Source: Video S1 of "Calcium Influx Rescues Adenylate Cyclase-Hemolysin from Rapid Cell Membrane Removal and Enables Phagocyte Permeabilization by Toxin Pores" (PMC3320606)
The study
The authors examine how the adenylate cyclase toxin (CyaA) of Bordetella, which binds the receptor CD11b/CD18 on phagocytes, is handled by the cells after binding, and whether the toxin's own activities affect this. They compare several toxin variants by live imaging.

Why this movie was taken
It shows the enzymatically inactive but otherwise intact toxoid, dCyaA (printed label: CyaA-MalE-OVA-AC⁻; it also carries MalE and ovalbumin epitope tags), for comparison with a mutant toxoid filmed separately. Live J774A.1 mouse macrophages on glass-bottom dishes were incubated at 37°C with 5 µg/ml of toxoid labelled with the dye Dyomics 647. Red is the toxoid itself; no other structure is labelled. Single panel, Olympus IX 81 fluorescence microscope, 60× oil objective. 20 frames; the printed clock runs from 3.6 to 20.0 min, so about 50 s per frame if evenly spaced. No scale bar.

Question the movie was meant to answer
Where in or on the cells is the labelled toxoid during the first 20 minutes of incubation, and does its distribution change over time?

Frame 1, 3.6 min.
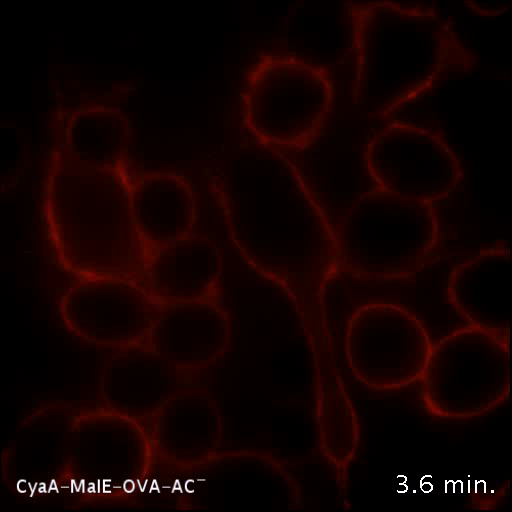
J774A.1 macrophages are phagocytes that carry the integrin CD11b/CD18 on their surface, and the toxoid uses this integrin as its docking site. In other work, CyaA bound to this receptor inserts into the plasma membrane, delivers its catalytic domain directly into the cytosol with an influx of calcium, and can form small cation-selective pores that leak potassium. dCyaA cannot make cAMP but should keep these membrane activities, so the movie tests where a toxoid that still acts on the membrane goes when cAMP signalling is absent. Macrophages normally internalise surface receptors and membrane continuously, so bound toxoid could either stay at the surface or move into endosomes, which would appear as bright spots inside the cells.

At 3.6 min the toxoid has already bound, outlining the rounded cells and the long, tapering process of an elongated one, while most cell interiors remain dark. Binding is therefore fast and spread around the cell periphery, though its strength differs between cells, perhaps through receptor level or focal height. The uneven rim of one rounded cell probably reflects membrane folds. The faint interior haze in the large cell at the left cluster is probably out-of-focus surface label; no distinct internal vesicles are evident yet.

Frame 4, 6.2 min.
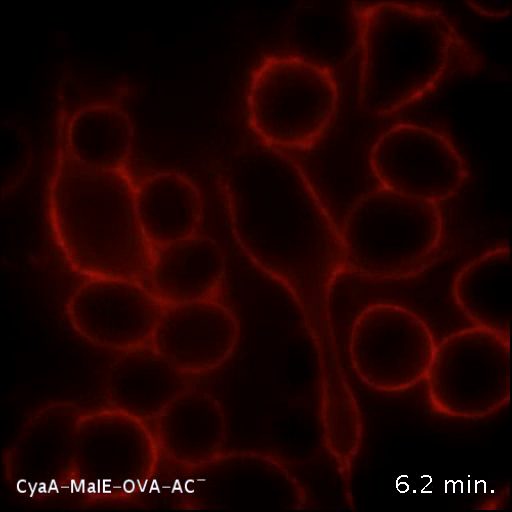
The macrophages are still loading toxoid onto their plasma membranes faster than they visibly clear it. Over these 2.6 min the rim signal rises by about half on average, in every well-outlined cell. Outlines that were faint or broken become more continuous, clearest in the weakly labelled cells of the left cluster and the cell touching the elongated macrophage. Free toxoid in the medium is probably still finding unoccupied CD11b/CD18; a slight focus change could sharpen some rims, but a gain shared by all cells is mainly new binding.

Cell interiors stay dark, with no distinct vesicles. Endocytosis may already be under way, but any carriers hold too little dye to stand out from the surface pool. The lower edge of the angular macrophage at the upper right keeps the bead it had at the start, and a second one beside it sharpens. Because the beads stay in line with the membrane and at fixed sites, they could be small folds or toxoid–receptor clusters, and uptake cannot be inferred yet. The large left cell keeps its diffuse haze without resolving into spots, which still fits out-of-focus surface label. The cells largely keep their shapes, so toxoid binding has caused no obvious rounding or blebbing so far.

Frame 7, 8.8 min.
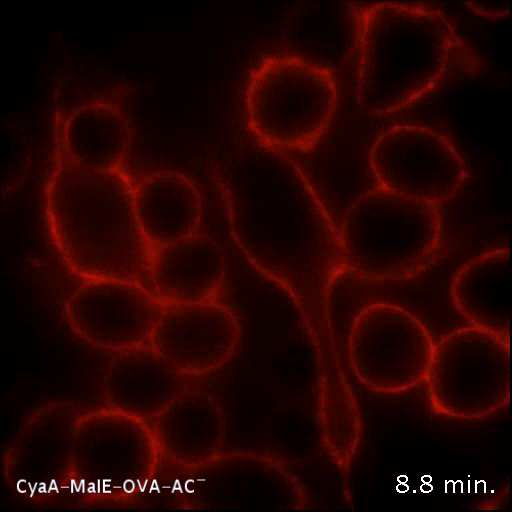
The macrophages are still holding the toxoid mainly at the plasma membrane, and binding continues to outpace any visible removal. Every outlined cell gains label at a similar pace, about a quarter more rim signal in 2.6 min, so the surface pool has not saturated, although the gain is smaller than in the first interval. Bright junctions between neighbours are best explained by two labelled membranes lying together.

No distinct spots have appeared inside the cells by 8.8 min. In other cells, fast-cycling receptors such as the transferrin receptor deliver ligand to endosomes within minutes, so toxoid uptake here is probably slow or still too dilute to see. Active toxin bound briefly and washed was reported to leave the surface of this same cell line within about 10 min (PMC3044178); here toxoid stays in the medium, so fresh binding could hide some loss. One possible brake is potassium leaking through toxoid pores, since potassium depletion blocks clathrin-coated pit assembly in other cells; this movie alone cannot test that.

On the angular macrophage's edge one bead blends in as the membrane around it fills with label, while the other persists at the same site. No label collects beneath them, which favours membrane folds or clusters over early uptake.

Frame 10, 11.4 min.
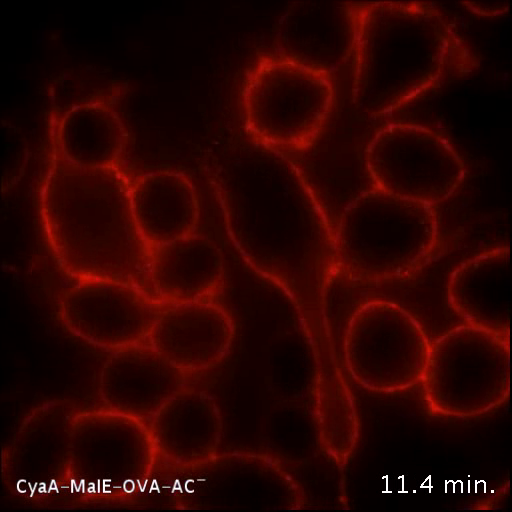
The macrophages still keep nearly all visible toxoid at the plasma membrane, but the surface layer is becoming grainier in places. Small beads develop at the large left cell's junction with its round neighbours, and fine specks dot the lower edge of the cell touching the elongated macrophage. These could be toxoid–receptor clusters, membrane ruffles or the first shallow endocytic carriers. Since they stay at or very near the rim, uptake is not yet shown.

Binding continues more slowly: rims gain about 14% in this interval, against about a quarter in the one before. Strongly and weakly labelled cells gain in similar proportion, so even the brightest membranes still have room for toxoid. The dim cell between the upper round and angular macrophages, already faintly outlined earlier, follows the same steady rise rather than starting to bind now.

The deeper cytoplasm still lacks distinct vesicles at 11.4 min. The upper round macrophage becomes more angular without blebbing or swelling, suggesting that its cortex still remodels with toxoid on its membrane.

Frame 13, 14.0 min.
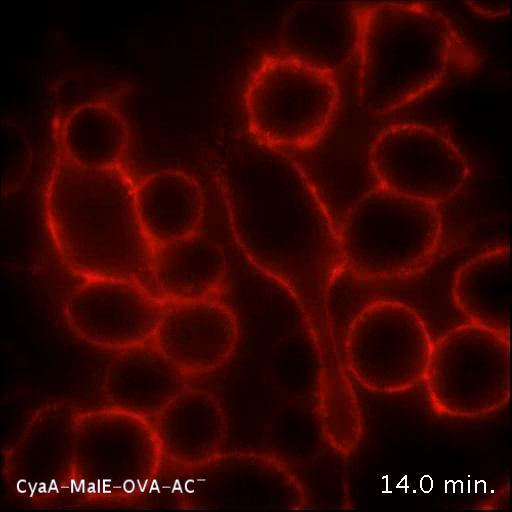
The macrophages still keep most visible toxoid at the plasma membrane after 14 min, and they are still loading it: rims gain about 14% again in these 2.6 min, the brightest ones included. Binding therefore still exceeds removal and the receptors are not yet full, while the interiors remain much darker than the edges.

The beads at the large left cell's junction with its round neighbour persist throughout this interval without moving inward. That favours stable toxoid–receptor clusters or a lasting membrane fold over carriers leaving the surface. Faint specks also sit near this cell's lower contact with another neighbour, but they are too close to the overlapping membranes to be called endosomes. In the cell touching the elongated macrophage, one small spot shows just inside the far rim at 13.1 min and is gone at 14.0 min, too brief to tell a carrier from a fold. The upper round macrophage has a broader, grainier rim, which could be ruffling, tilted membrane or vesicles just beneath the surface.

The elongated macrophage's tip becomes blunter and its thin trailing strand fades, probably a slight retraction, so the cell still remodels its shape with toxoid bound.

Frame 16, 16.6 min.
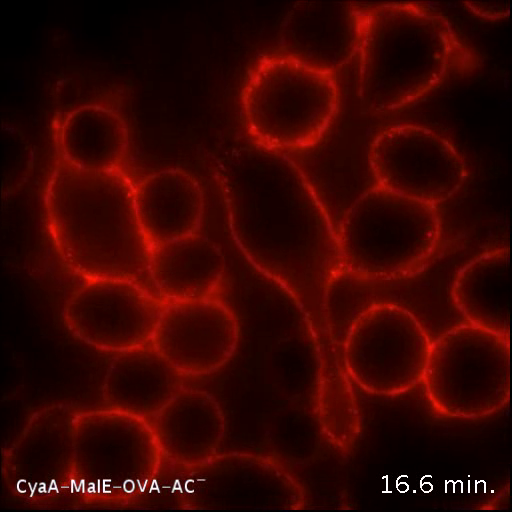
The macrophages are probably beginning to take small amounts of toxoid into peripheral endocytic carriers, while most of it stays on the plasma membrane. Discrete spots now sit just inside the rim in several cells. The cell touching the elongated macrophage shows one along its far side, hardly visible at 14.8 min, distinct at 15.7 min and clearer by 16.6 min. The angular macrophage has one standing clear of its right-hand rim beside a bead still on the membrane, its oval neighbour has one under its upper rim, and the large left cell has fine specks inside its lower left edge. Unlike the earlier beads, some of these spots are separated from the membrane line, which fits early endosomes, although inward folds or tilted membrane could look similar.

Appearance in separate cells within a few minutes suggests that carriers have now gathered enough dye to be seen, rather than that uptake has just begun. The rims do not dim; they still gain about 10% in this interval, so arrival at the surface exceeds whatever leaves it. The deep cytoplasm stays dark, so any internalised fraction is small and has not moved far inward. This fits slow uptake, without revealing whether potassium leak is the brake.

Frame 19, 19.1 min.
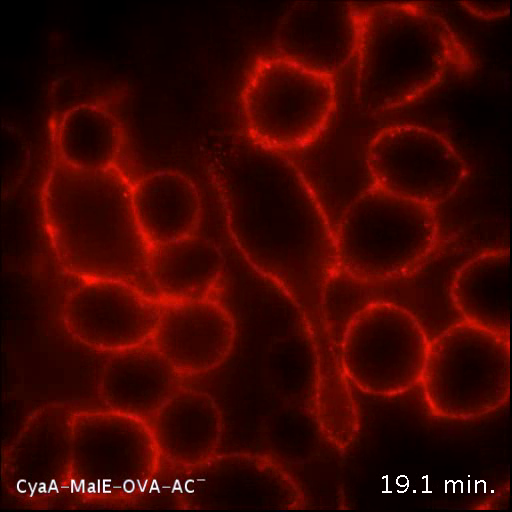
The macrophages still hold most visible toxoid at the plasma membrane after 19 min, and a small population of peripheral spots persists beneath it. In the cell touching the elongated macrophage a spot is visible just inside the far rim in every frame of this interval, and two lie there by 19.1 min. The angular macrophage's spot stays visible for about two minutes, then comes to lie against the rim and loses contrast, so it is either returning to the surface or being overtaken by the moving edge. The specks in the large left cell fade late in the interval. Spots that last from frame to frame are more likely to be carriers or stable inward folds than chance flicker, but none grows into a large vesicle or travels toward the cell centre.

The surface itself stays active. The upper round macrophage becomes more polygonal, the angular one's outer flap brightens, probably a ruffle, and fine specks become clearer at the elongated cell's broad end, perhaps toxoid on thin protrusions. Rims gain about 7%, so loading is slowing but has not stopped, and with the deep cytoplasm dark any internalised fraction is still small. Slow entry remains plausible, but its cause is untested here.

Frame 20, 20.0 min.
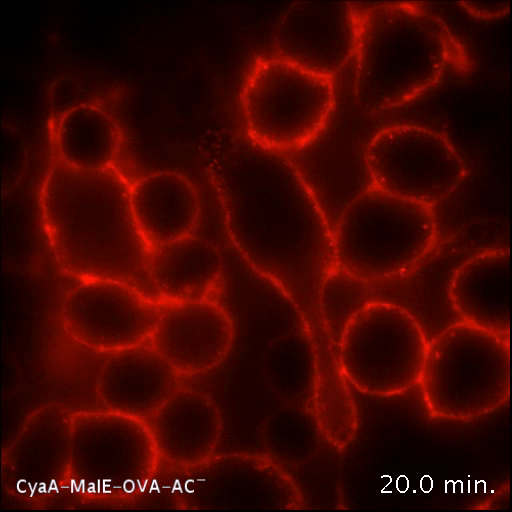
By 20 min the macrophages still keep the great majority of visible toxoid on the plasma membrane, with perhaps a small fraction in carriers just beneath it. The peripheral spots remain: one stands well clear of the rim in the cell touching the elongated macrophage, two lie near the angular macrophage's right-hand rim, others line the oval neighbour, and the outer of the two touching round cells at the lower right now has one inside its rim, brighter than the speck near there at 19.1 min. Slightly sharper focus in this last frame probably adds to their contrast, but spots in four cells, some seen for several minutes, make limited endocytosis plausible; small folds are not excluded. The specks at the elongated cell's broad end are sharper, probably toxoid on fine protrusions or adhesion remnants.

Over the whole movie, rim signal rises almost threefold, part of it from a general rise in out-of-focus light. Loading slows steadily without a clear plateau, and the toxoid is not visibly cleared into the deep cytoplasm. That fits slow uptake; whether the toxoid's membrane activities cause it needs the mutant comparison.

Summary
J774A.1 macrophages carry CD11b/CD18, the integrin that docks CyaA, so labelled dCyaA gathers on their plasma membrane. In other work, bound CyaA inserts into this membrane, admits calcium and forms potassium-leaking pores; the enzyme-dead toxoid still leaks potassium without making cAMP (PMC5666340). At 3.6 min toxoid already outlines many cells. Every measured rim then brightens, almost threefold on average by 20 min. The gain per 2.6 min falls steadily, from about 47% to 25%, 14%, 14%, 10% and 7%, so binding slows but never clearly reaches a plateau, and strong and weak cells follow similar courses. From 11.4 min the surface grows grainier, probably through clustering or folding. A brief spot inside one rim at 13.1 min is followed, from 15.7 min on, by small spots just inside several rims, some of which persist for minutes. Some are probably early endocytic carriers. The deep cytoplasm stays largely dark, and cells change shape modestly without obvious blebbing, so bound toxoid causes no gross damage in this window.

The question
The toxoid sits mainly on the plasma membrane throughout the first 20 min. Its surface amount keeps rising, fastest before 8.8 min, and its distribution becomes slightly more punctate, with small peripheral spots from 15.7 min. No large internal pool forms. The companion movie of the mutant toxoid shows what visible uptake looks like: spots are common by 8.8 min and bright vesicles fill many cells by 14 min, though with another dye and flatter-looking cells. When both toxoids are given together, both stay near the rim as fine beads, which suggests that dCyaA affects how the cell handles either toxoid, rather than only its own entry. Which membrane activity is responsible is not tested here. Without a membrane or endosome marker, spots could be carriers, folds or clusters. Because toxoid stays in the medium, new binding could also hide some removal; active toxin bound and then washed was reported to leave the surface of these cells within about 10 min (PMC3044178).

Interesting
1. Neighbouring macrophages differ strongly in toxoid labelling. The dimmest, such as the cell between the upper round and angular macrophages, are outlined early and brighten steadily, so they differ in amount rather than in when binding starts. This could reflect CD11b level, access to toxoid or focal height. The difference is clear; its cause is uncertain. Co-staining CD11b, blocking it with an antibody and taking z-stacks would separate these.

2. Fine specks build up at the elongated macrophage's broad end over the second half of the movie and are sharpest at 20.0 min, partly beyond its outline. They could be toxoid on thin protrusions, shed vesicles (a possible membrane-repair response) or adhesion remnants. I am confident they are there, not what they are. A membrane dye, an actin reporter and fast imaging, with and without extracellular calcium, would help.

3. Peripheral spots appear in only some cells, can persist over several frames and do not visibly move deep. They may be early endosomes held near the surface, with moderate confidence. Testing needs EEA1 or Rab5 co-labelling, surface quenching of the dye, and a dynamin inhibitor.

